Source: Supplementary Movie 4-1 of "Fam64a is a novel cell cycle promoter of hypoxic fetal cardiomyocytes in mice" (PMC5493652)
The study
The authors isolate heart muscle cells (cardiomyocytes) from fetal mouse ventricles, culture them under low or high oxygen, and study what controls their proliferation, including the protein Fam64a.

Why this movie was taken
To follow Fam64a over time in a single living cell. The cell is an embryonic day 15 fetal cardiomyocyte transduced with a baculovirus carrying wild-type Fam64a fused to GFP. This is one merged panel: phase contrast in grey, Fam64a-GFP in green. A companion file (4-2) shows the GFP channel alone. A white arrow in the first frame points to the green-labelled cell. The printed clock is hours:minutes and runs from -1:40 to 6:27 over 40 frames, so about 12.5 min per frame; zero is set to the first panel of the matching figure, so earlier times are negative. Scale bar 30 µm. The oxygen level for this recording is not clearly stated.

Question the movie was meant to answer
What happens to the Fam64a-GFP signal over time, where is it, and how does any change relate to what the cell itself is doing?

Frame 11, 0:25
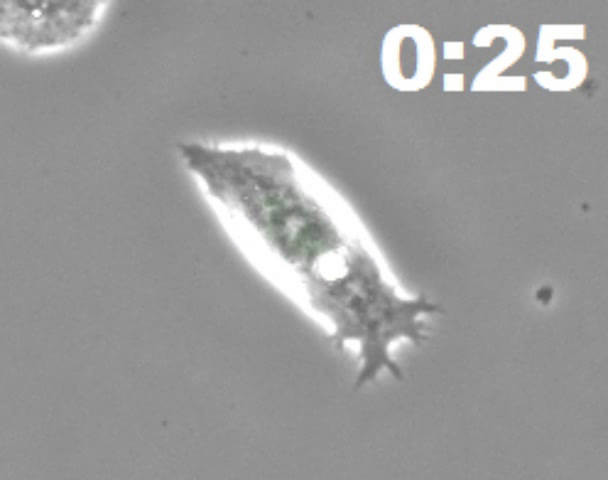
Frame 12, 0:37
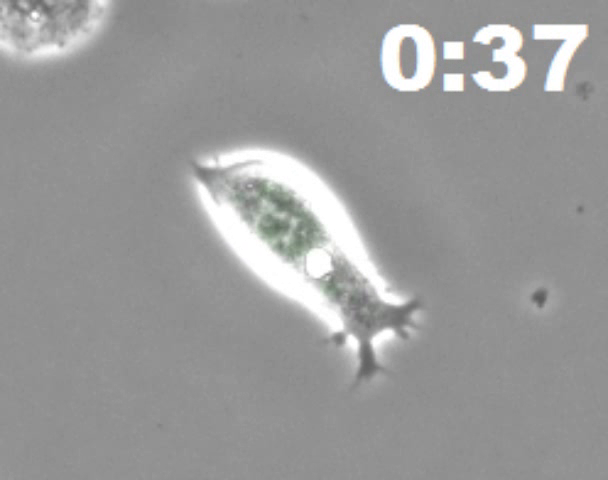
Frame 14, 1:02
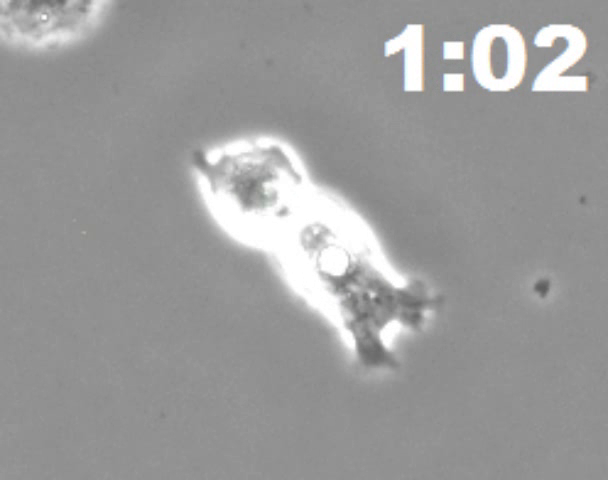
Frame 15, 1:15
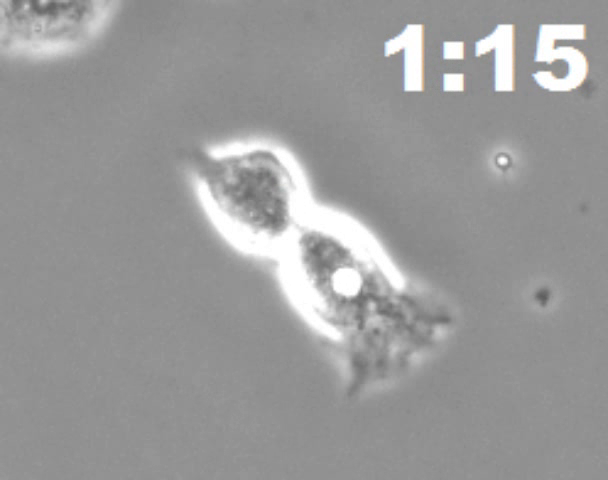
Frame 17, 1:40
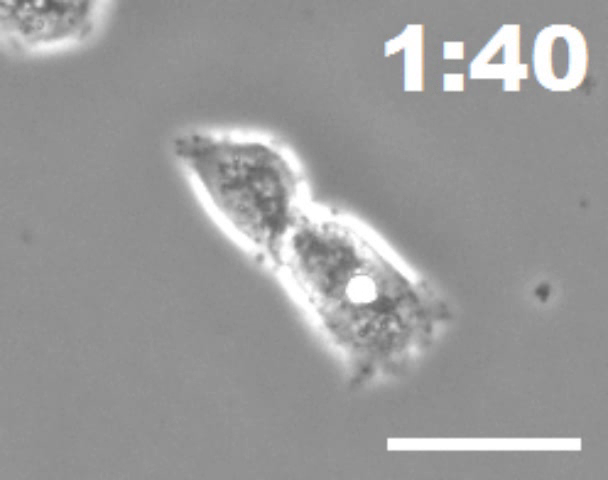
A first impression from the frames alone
Most Fam64a-GFP is lost while the cell is still one body, before any furrow. Seen: the nuclear pool disperses between 0:12 and 0:25. By 0:50 the undivided cell holds about a fifth of its 0:12 summed signal (from notes on the GFP channel). The waist appears only at 1:02, and no signal is detectable at 1:15. Dilution after nuclear envelope breakdown should not halve a signal that is already dispersed (0:37 to 0:50). Known: Fam64a is an APC/C target. Inference: its destruction starts early, around metaphase, so this cell may complete division with very little Fam64a. This is probably the effect the movie was made to show, so the novelty lies in the timing.

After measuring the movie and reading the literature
Early Fam64a loss is partly a display effect
In one dividing fetal heart cell the green Fam64a signal drops about five-fold before the cell pinches, as the authors already report, but the picture has a hard black floor that can hide spread-out signal, and in the one other heart cell filmed at least half of it was still there just before the pinch.

What could not be tested comes first: these movies carry no chromosome marker, raw intensities, stable fluorophore or APC/C block, so neither the mitotic phase nor the cause of signal loss can be fixed from them.

In the one cell of Movie 4, Fam64a-GFP sits in the nucleus, spreads as the nucleus breaks down, then is gone. The first reader's numbers hold as displayed: taking 0:12 as 1, the sum is 0.10 at 0:25, 0.37 at 0:37, 0.21 at 0:50, 0.04 at 1:02 when the waist appears, and zero at 1:15.

The same trace warns against reading it as protein amount. The sum rises almost four-fold from 0:25 to 0:37 with no nuclear pool in either frame. The background is one flat value without camera noise from 0:00 on, and a dark ring surrounds the bright nucleus: a clipped floor and, I infer, a local filter. A compact nucleus passes it; the same molecules spread out may not.

The only other cardiomyocyte, Movie 5, shows low-level signal. Its nuclear pool also disperses, but the total above baseline stays at 1.08-1.24 in four undivided frames and drops to 0.31 in the first furrowed frame. Against me, a neighbouring round cell brightens meanwhile; correcting fully for it leaves 0.54-0.90, then about 0.2. Either way this cell does not lose four-fifths before its furrow. An artificial floor tuned to Movie 5 turns its steady total into 0.13-0.19, so a floor can suffice; it does not reproduce the halving from 0:37 to 0:50, which may be real.

The source paper already reports the loss (Fig 6a, 6c) and supports proteolysis by degron mutant and Cdh1 knockdown (Fig 7). Those bear on cause, not minute of onset. Supplementary Fig 1 puts anaphase to telophase near 14 minutes, so an unfurrowed cell at 0:50 may already be in anaphase. The authors set dilution aside because fibroblasts keep signal. Here the fibroblast's lit area only doubles on dispersal, 205 to 433 square micrometres, from a nucleus with 25% of its pixels saturated. The cardiomyocyte nucleus is 92 square micrometres in an outline of at most about 730, so its dilution may be several-fold greater; display scales are not shared, so this is only suggestive.

So: observation real as displayed (1 of 2 cardiomyocytes) and already published; early destruction is undecided. That much of the protein may persist to the furrow is a 0.4 possibility.

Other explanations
A. True loss of most Fam64a before anaphase (first reader and authors), about 0.3.
For: fall from 0:37 to 0:50 in an already dispersed cell; gain-corrected Movie 5 allows 10-46% early loss; Fig 6c, degron mutant and Cdh1 knockdown.
Against: non-monotonic sum, clipped floor, Movie 5 not showing an 80% loss. 'Before the furrow' is not 'before anaphase': Supplementary Fig 1 puts anaphase to telophase at about 14 min (n=8-11 cells), and frames are 12.5 min apart, so the 0:50 cell may already be in anaphase. Metaphase and anaphase cells in Fig 6c still show cytoplasmic green, called background and not quantified.

B. Bleaching, about 0.03 as main cause. For: slow decline before dispersal in both cardiomyocytes. Against: stepwise fall, partial rebound.

C. Focus or rounding alone, about 0.05. For: the fibroblast GFP sum also dips then rebounds (0.85, then 1.21 of frame 9) as it spreads and rounds. Against: no return for 5 h.

D. Dilution with no later loss, about 0.02. Against: daughters' nuclei never relight; Movie 5 total falls about three-fold in one frame at division.

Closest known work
Nearest, opened: PMC5493652 (the source): same cell, same claim of early loss, same APC/C cause, dilution rival named. Left as new: only the measured rebound, the clipped floor, and that Movie 5 does not show an 80% loss before the furrow.
Zhao et al. 2008 PNAS (RCS1 in HeLa): could not be opened; known through the source, which says degradation at mitotic exit.
PMC9118685 (opened by keyword): same group, transgenic Fam64a; cites APC/C degradation, no mitotic time course in passages read.
PMC5356563 (opened by keyword): CATS/FAM64A in blood cells; no live mitotic timing in passages read.
PMC8280194 (opened by keyword): prometaphase securin destruction in mouse oocytes; same general kind of pre-anaphase APC/C-substrate loss, different protein and cell.

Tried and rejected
Duplicate or spliced frames: none. Threshold as cause of the one-fifth value: no. Fixed-background sums for Movie 5: unreliable, replaced by a plane per frame. Baseline choice in Movie 5 (late mean, frame 18, or scaled to the round cell): frames 12-15 stay at 0.90-1.25; zero baseline 1.05-1.14; full gain division plus baseline 0.54-0.90. Staging by chromosomes in phase or DIC: not possible. Merged fibroblast 6-1 falls while GFP-only 6-2 does not (0.58 versus 1.21 of frame 9 at frame 11); the merge is suppressed where phase is white, so merged sums are weak evidence, including 4-1 at 1:02.

